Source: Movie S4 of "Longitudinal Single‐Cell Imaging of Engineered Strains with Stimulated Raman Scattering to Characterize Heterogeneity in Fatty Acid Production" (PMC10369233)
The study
The authors use stimulated Raman scattering (SRS), a label-free chemical imaging method, to measure free fatty acids in living Escherichia coli engineered to make them. They also film growing cells by phase contrast.

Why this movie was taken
It is one of three phase contrast movies of strain AbTE*-FV50 used to measure growth of single cells before an endpoint SRS image. The strain expresses a mutant Acinetobacter baylyi thioesterase, plus fadR and vhb50, to produce free fatty acids. Cells were induced with 50 µM IPTG and grown on an agarose pad of M9 minimal medium with 2% glucose at 31 °C. Single panel, 100× objective, no fluorescent marker; phase contrast does not report fatty acid content. One frame every 20 min; the printed clock (h:min) runs from 00:00 to 17:20. No scale bar is shown. The supplement links the movie to Figure S15b, but this is probably a misprint for S17b.

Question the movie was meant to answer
How do individual cells of this production strain grow and divide over time, for later comparison with their fatty acid content?

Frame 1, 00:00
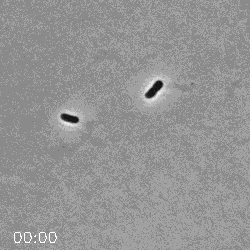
Two isolated *E. coli* cells are founding separate lineages on the pad, and each must split its carbon between growth and fatty acid production. A rod of this species normally lengthens by inserting new peptidoglycan along its side wall, guided by MreB. It then divides at mid-cell, where FtsZ organises the septum. Both steps need new phospholipid, made from acyl chains carried on acyl carrier protein (ACP). The mutant thioesterase induced by IPTG cuts some of those chains off ACP as free fatty acids, competing with membrane synthesis. From other work, FadR raises expression of unsaturated fatty acid synthesis genes and represses β-oxidation, while vhb50, probably a *Vitreoscilla* haemoglobin variant, should support oxygen use. The experiment asks how fast each descendant grows and divides under this load, and whether sisters diverge.

Both founders now look like intact, regular rods: they are uniformly phase-dark, as expected of dense cytoplasm, with no filamentation or ghosting. The larger founder has a faint narrowing near its middle, so it may be further through its cycle, though a constriction is not certain at this resolution. The other is slightly shorter and thinner, with no clear septum. One frame cannot show whether either is growing yet or still adapting to the pad, and their fatty acid content is invisible here.

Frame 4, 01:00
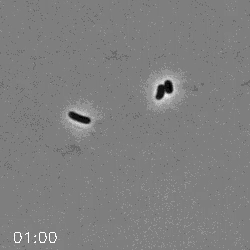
The larger founder has completed its division, so the faint narrowing noted at the start was a real septum. Its mid-cell constriction deepened by 00:20, and by 00:40 the two halves bent at the junction. By 01:00 the daughters had pivoted into a staggered side-by-side pair. That hinge-like motion suggests the shared septal wall was being cut. In *E. coli* generally, amidases do this as FtsZ-organised synthesis builds the new poles. Continued elongation against the pad probably buckled the weakened joint, and adhesion may then hold the sisters alongside each other. The daughters look slightly unequal in length, but their tilt and contact make this uncertain.

The second founder is still elongating, by roughly a quarter to a third in the hour, at nearly constant width and without a visible constriction. If sustained, that means doubling in about 2.5–3 h. Both cells therefore supply enough envelope material to grow or divide despite thioesterase induction, though without a control strain the cost of fatty acid production cannot be judged.

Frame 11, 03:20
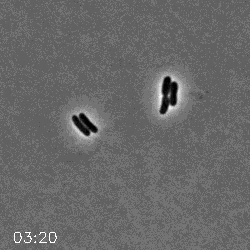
Growth is sustained in both lineages, and the first pair of sisters is diverging. The second founder constricted at mid-cell by 01:40 and hinged apart by 02:00. Its daughters then slid alongside each other by 02:40, repeating the first founder's sequence. These two daughters have since elongated to similar lengths, so that division was nearly symmetric and their growth is well matched.

In the first lineage, the longer sister has grown about 2.3- to 2.5-fold since 01:00 and now has a deep mid-cell constriction. This comes about 2.5 h after its birth, though cytoplasmic separation cannot be confirmed. Its sister has lengthened by about 70–90% and shows only a faint mid-cell narrowing. The earlier hint of unequal sisters is therefore supported. Under "adder" size control, larger newborns divide earlier because each cell adds a constant length (PMC5895768). The order fits that, but the longer sister has already added about twice the length her sister has, so a constant increment does not account for the pair. Her proportionally faster elongation needs another cause. Unequal plasmid or enzyme inheritance, or different thioesterase load, could contribute, but phase contrast cannot distinguish these.

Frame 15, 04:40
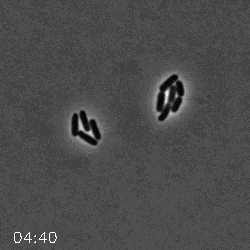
The two lineages have grown from five visible cell bodies to ten cells, and growth is now faster. Summed cell length rose roughly 1.8-fold in 80 min, a doubling time near 1.6 h, probably because the cells have adapted to the pad.

In the second lineage, the sisters constrict within about 20 min of each other, giving four similar cells by 04:00. In the first, the shorter sister splits by 03:40, only slightly after the longer one, having added far less length since birth. The longer sister's two daughters then divide again by 04:20. She had therefore divided at unusual length, with septation lagging behind elongation. Her large daughters, perhaps with replicated chromosomes already segregated, needed little further growth, and their rapid division restores typical size.

One granddaughter inside this cluster is paler. Neighbours may be lifting it out of focus, or its cytoplasm may be less dense; it keeps its rod shape and seems to lengthen slightly, so lysis is not evident.

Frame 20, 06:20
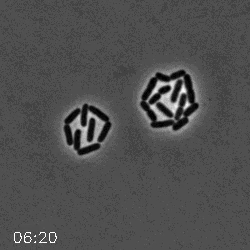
Both lineages keep growing, with summed cell length rising a little more than twofold in 100 min. The second lineage stays synchronous: its four cells split together by 05:20, and the eight daughters then elongate without another division. The first goes from six to about fifteen bodies in staggered steps, with a further septum forming. One outer cell nearly doubles in length without dividing. Each lineage probably inherits its timing from its founder's early divisions, while variable septation adds scatter.

The pale granddaughter also divides, and one of its daughters divides again. This argues against dying and favours an optical effect or mild density difference.

The cells are also spreading apart. Peripheral rods line up pole to pole around open space while inner rods lie separated, which weakens my earlier suggestion of lateral adhesion. At the same age, two other colonies of this strain filmed the same way pack their rods tightly side by side: bright gaps take up about a third of the area here but only 13–19% there. Both founders on this pad make the open pattern, so a local condition, perhaps a thicker liquid film under the agarose, is a better guess than a capsule or other polymer made by the whole strain. Nothing here identifies the spacer or ties it to fatty acids.

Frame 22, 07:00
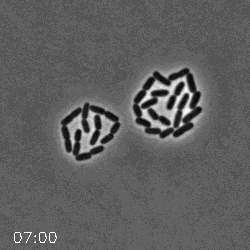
The second lineage runs a nearly synchronous division wave: five of its eight cells divide or constrict by 06:40 and two more by 07:00, giving about 15 bodies. The remaining rod lengthens without a clear septum. Most cells last divided around 05:20, so their cycle takes about 80–100 min. Synchrony is loosening as small differences in growth and septation accumulate.

The first lineage rises from about 15 to 20 as its longest rods split, including long outer ones, while shorter, recently born cells mainly elongate. This fits length-dependent division, and the delayed septation noted earlier was temporary. Summed length rises only about 1.3-fold, so the jump in number mostly partitions existing biomass.

Many new sisters stay end to end, bent at their junction, instead of sliding side by side. Residual polar attachment probably lets elongation stretch the cell-lined perimeter. A thin liquid film could align rods along its edge, and would explain more simply than secreted polymer why both unrelated lineages on this pad share the pattern.

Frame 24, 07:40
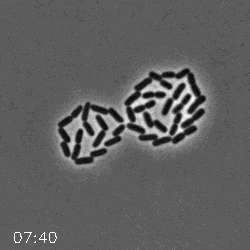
The lineages are now out of phase: the first divides in a burst while the second mostly elongates. In the first, two peripheral rods split by 07:20. By 07:40 four long inner rods and about three outer ones have divided or deeply constricted, taking the lineage from 20 to about 29 bodies. Rods born around 07:00 lengthen instead, supporting length-dependent division. The second gains only one cell, to 16, when its last undivided rod splits by 07:20. That rod's septation was delayed rather than blocked; its relatives, about 40–60 min into their cycle, elongate between waves.

The colonies' edges now nearly touch pole to pole. Growth widens both, but the first lineage's facing side advances further than its far side. Growth alone may not explain that asymmetry; a liquid film joining the colonies could draw them together by capillarity, though uneven adhesion to the pad is another possibility. Inner cells still keep their spacing, so neither a film nor polymer can be excluded.

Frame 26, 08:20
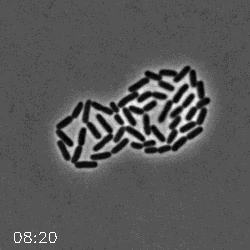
The lineages still alternate, but now both mostly elongate. The second gains only one cell (16 to 17), while most of its rods lengthen by roughly a quarter, so its next division wave is building. The exception, beside the junction, constricts by 08:00 and separates into two notably short daughters by 08:20, while longer relatives show no clear septum. Length therefore influences division here but does not set a strict threshold; septum timing varies from cell to cell.

The first lineage goes from about 29 to 32. Two adjacent lower-edge rods constrict together and split, and one on the far edge divides. Some of these daughters overlap or shift inward, so the end-to-end perimeter is starting to buckle into layers.

The colonies have joined, with no obvious mixing across the border. Their combined span grows only slightly despite continued elongation, as cells fill the notch between them. A shared liquid film pulling cells together fits this better than free outward expansion, but pad friction or a polymer matrix could contribute.

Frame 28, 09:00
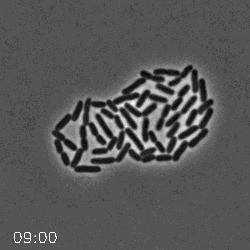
The second lineage has entered its predicted division wave, but less synchronously than before. Three of its rods have split by 08:40 and three more by 09:00, taking it from 17 to 23 cells, while the longest lower-edge and inner rods still lack a clear septum. Most of these cells were born around 06:40–07:00, so their cycles now last roughly 100–140 min against 80–100 min earlier. That could reflect slower growth or later septation; thioesterase load is one possible cause, but this movie cannot isolate it.

The first lineage starts another round too, as about five rods in its interior and upper edge divide and one or two others are constricted (32 to about 37–39 bodies). The lineages therefore no longer alternate. The short daughters born by 08:20 only elongate, consistent with loose length control.

Growing cells keep filling the notches between the colonies, rounding the shared outline while its long axis extends only about 5%. Inner spacing persists, so film tension and polymer both remain plausible.

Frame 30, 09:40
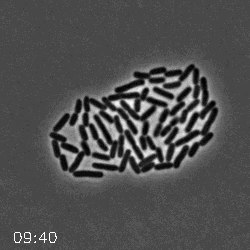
The division burst has shifted to the first lineage. About eight of its rods split across the interior and far edge, with another deeply constricted beside that edge, taking it from about 37–39 to 46–48 bodies. The second lineage gains only two, to about 25, when adjacent rods near its upper edge divide. Its longest lower-edge and inner rods keep elongating without a clear septum, as do two long upper-edge rods in the first. Septation is therefore lagging elongation in these cells, although growth continues.

Several undivided rods lengthen by roughly 15–25% in 40 min, implying doubling in about 2–3 h. Slower growth thus probably contributes to the longer cycles, alongside delayed septation. Local nutrient or oxygen limitation or thioesterase load could be responsible; neither is measured.

The shared outline now widens by about 4–6% along both axes, so growth pushes outward as well as filling notches. Many new sisters stay pole to pole or slightly offset, and the inner gaps persist.

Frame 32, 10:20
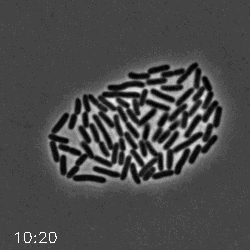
The first lineage's division burst is tapering off, and both lineages now put more into lengthening than into septation. Around four of its rods finish dividing by 10:00, including the one already constricted at the far edge, while one upper-edge rod appears to be constricting by 10:20. In the second lineage, a lower inner rod splits by 10:20, and a border rod of uncertain lineage yields two short daughters. The total rises only from about 72 to 78.

The delayed upper-edge, lower-edge and inner rods still lengthen by roughly 12–20% in 40 min without a clear septum, reaching about twice the length of many neighbours. Their envelope synthesis therefore continues while division lags; late FtsZ assembly or septal activation, or unfinished chromosome segregation, could explain this, but none is visible.

Two of these edge rods now curve. Growth against neighbours, pad friction or a film boundary probably bends them. The outline expands by about 3% along its length and 8–10% across, so the colony is becoming rounder.

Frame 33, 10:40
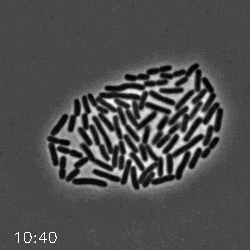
The lull at 10:20 was brief: a new division burst has started, mostly at the colony's edge. In the first lineage, five neighbouring rods along the upper edge have split or deeply constricted together, and another has divided on the lower far edge. In the second lineage, two rods near its outer end and one near its upper border have also split, and another at the outer tip looks pinched. The total rises from about 78 to 87.

The clustered upper-edge divisions suggest close relatives that still share cycle timing. Better oxygen or nutrient access at the edge could also contribute, but interior rods mostly only lengthen and may simply be at another phase.

The two delayed upper-edge rods and the longest lower-edge and inner rods still lack a clear septum. Several of them lengthen by roughly 5–8%, so their envelope synthesis continues even as adjacent cells divide. A local condition alone therefore poorly explains their delay; cell-specific septation or chromosome problems are more likely.

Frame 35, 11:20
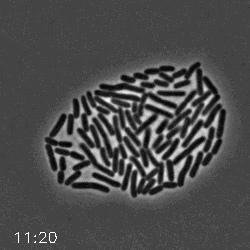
The colony is between division bursts: cells mostly lengthen while only about four rods finish dividing, taking the total from about 87 to 91. Two split by 11:00: the rod pinched at the second lineage's outer tip, which confirms that pinch as a septum, and one on the lower edge. A neighbouring lower rod and an inner rod follow by 11:20, so this small set of divisions is not confined to the edge.

The delayed rods no longer grow alike. The longest upper-edge rod gains about 15% in 40 min, which would double it in roughly 3 h, but the lower-edge rod gains only about 5–7%, less than half as fast. Neither divides, so the septation delay does not follow from one shared growth rate. The longest upper-edge rod is now kinked near its middle; that could be early constriction or bending by neighbours. Its envelope keeps growing either way.

The newborn upper-edge sisters also elongate, and some tilt into a staggered row. Growth against neighbours and the colony boundary probably buckles their loose pole-to-pole chains as the outline widens by about 3% and 7% along its two axes.

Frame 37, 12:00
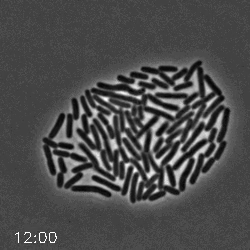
The colony stays mostly in an elongation phase, with only about four rods dividing, taking the total from about 91 to 95. A long inner rod toward the far right, one near the colony centre and one just inside the right edge split by 11:40; an inner left-hand rod is deeply pinched by then and parts by 12:00. Septation remains scattered, as expected when cell cycles drift apart.

The longest upper-edge rod still has not divided, and its shape has become more wavy, with its inner end curled. This favours buckling over the early constriction I considered at 11:20: its side wall probably keeps lengthening while neighbours and pad friction resist its ends. Missed septation is what leaves a cell long enough to bend this way. A long rod in the right interior is now notched near its middle, a possible early septum.

Delayed rods gain roughly 8–9% and newborn edge cells about 15%, suggesting doubling times of about 3–6 h. Growth is probably slowing further, from nutrient limitation, oxygen limitation or product load.

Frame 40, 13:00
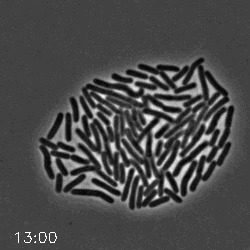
The colony has slowed, and septation has slowed more than elongation: only about two rods divide in an hour, taking the total from about 95 to 97. Both are on the right side: a rod just inside the upper right border separates, and the right-edge rod is deeply constricted end to end by 13:00. A lower right rod also narrows at its middle, but only by about a fifth, so it is at most an early septum and may just be bending there.

Most other cells only lengthen. Upper-edge cells born around 10:40 gain roughly 20–25%, a doubling time near 3–4 h, but the delayed lower-edge rod gains only about 10%. Nutrient, oxygen or product limits remain possible causes.

The notch I suggested was an early septum in the long right-interior rod has not deepened; the cell has bent instead. The longest upper-edge rod curls into a tighter hook, and the lower- and left-edge rods kink, supporting buckling of cells growing against resistance. In the centre and right interior, paler rods increasingly overlap, so crowding is probably pushing some into a second layer.

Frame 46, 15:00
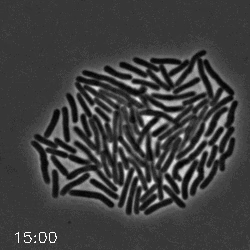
Septation has almost stopped while elongation continues at a slower pace, so existing cells are mostly getting longer. I see no clear new division in two hours, leaving about 100 bodies. The narrowed lower-right rod kinks further without its neck deepening, and a neighbouring edge rod becomes stepped, but neither has separated. Many upper-edge cells lengthen by about 25–40%, implying doubling in 4–6 h, and the delayed lower-edge rod gains only about 7%. Upper-edge cells born around 10:40 have more than doubled in length since birth without dividing. Starvation usually leaves *E. coli* smaller, through reductive division and dwarfing (PMC4717247), so a block in septum assembly or chromosome segregation may add to nutrient or oxygen limitation. A simple shortage of membrane fits less well, because in other work fatty acid synthesis defects shorten cells; partial inhibition does, however, impair the division machinery (PMC5825171).

The outline grows only about 6% by 9%, slightly less than the cells lengthen, so more rods overlap in the pale centre and right interior. The longest upper-edge rod's hook partly opens as a lower-right interior rod curls its end. Such bends therefore look like reversible buckling under shifting contacts, not fixed wall defects.

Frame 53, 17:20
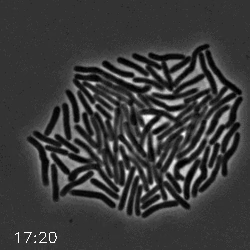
The colony is now approaching growth arrest, and division remains stalled. I see no clear separation in 140 min, so about 100 bodies remain. The kinked lower-right rod stays joined with the same shallow neck, and the stepped right-edge rod shows a bend with hardly any narrowing, so neither has advanced toward division for over two hours. Many edge rods still gain about 15–25%, implying doubling in roughly 7–12 h. Several central rods barely lengthen, which would fit poorer oxygen or nutrient access, but the delayed lower-edge rod has almost stopped too, so cell-specific limits matter as well.

The outline expands only about 5% each way. Edge rods slide outward, and the longest upper-edge rod straightens while still gaining about 16%, again showing reversible bending rather than a fixed wall defect. No cell obviously ghosts or lyses, so arrest probably reflects failing biosynthesis or septation rather than envelope collapse.

The population entering SRS is therefore slow-growing, with uneven lengths and growth rates. Whether fatty acid load underlies that variation needs the endpoint chemical image.

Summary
Each *E. coli* cell elongates by adding envelope along its side wall and divides by mid-cell septation, while the induced thioesterase should divert acyl chains from membrane lipid into fatty acids. Two founders divided by 01:00 and 02:00. Growth then sped up: between 03:20 and 06:20 summed cell length doubled about every 1.5 h. The second lineage divided in near-synchronous waves, the first in staggered steps, and this timing drifted apart by 09:00. The colonies met by 08:20 and shared one rounded outline by 11:20. Elongation slowed gradually, with summed length doubling in about 2 h between 07:00 and 09:00 and in about 3.5 h near 11:00, and after 09:40 septation fell further than elongation. The total reached about 91 bodies at 11:20 and 97 at 13:00, and I saw no clear division afterwards. Cells kept lengthening, bent against neighbours and overlapped in the centre. By 17:20 edge rods were doubling in roughly 7–12 h, several central rods barely grew, and none had obviously lysed. Nutrient or oxygen shortage, or product load, probably caused the slowdown.

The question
The movie answers this partly. Individual cells grow and divide well at first, with cycles of about 80–100 min near 07:00, lengthening to 100–140 min by 09:00. They then elongate with almost no division from 13:00 to 17:20. Cell-to-cell variation is clear: the first sisters differ by 03:20, and long undivided rods sit beside dividing cells at 10:40 and 11:20, themselves growing at different rates. Early frames support lineage tracking, but central overlap makes late counts and lengths approximate and could hide divisions. With no scale bar, lengths are relative. Without a matched control strain or the fatty acid image, the movie cannot link growth to production.

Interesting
1. Septation stops before elongation. Most rods at 17:20 are longer than at 11:20, unlike the shrinking usual in starved *E. coli* (PMC4717247). Two other colonies of this strain also end with long, bent rods. Failed septum assembly or unsegregated chromosomes could explain it. Membrane shortage alone fits poorly, since fatty acid synthesis defects shorten cells, although partial inhibition impairs the division machinery (PMC5825171). The uncoupling is fairly certain, its cause is not. Test with FtsZ, FtsN and nucleoid labels, and compare an inactive thioesterase.

2. A few cells stay undivided for hours. The lower-edge rod shows no clear septum from 09:00 to 17:20, while nearby cells divide. It elongates more slowly than the longest upper-edge rod from 10:40 on. This suggests cell-specific damage or uneven plasmid or enzyme inheritance; I am confident of the delay, not the reason. Test with a tagged thioesterase, an SOS reporter and SRS of the same cells.

3. Both young colonies form open, polygonal rings of rods with separated inner cells (06:20), which later only partly fill. Two other colonies of the same strain pack tightly at that age, so a local condition such as a liquid film under this pad is likelier than a strain-wide capsule. The contrast is clear, the mechanism a guess. Test with drier and wetter pads first, then capsule mutants and polysaccharide stains.

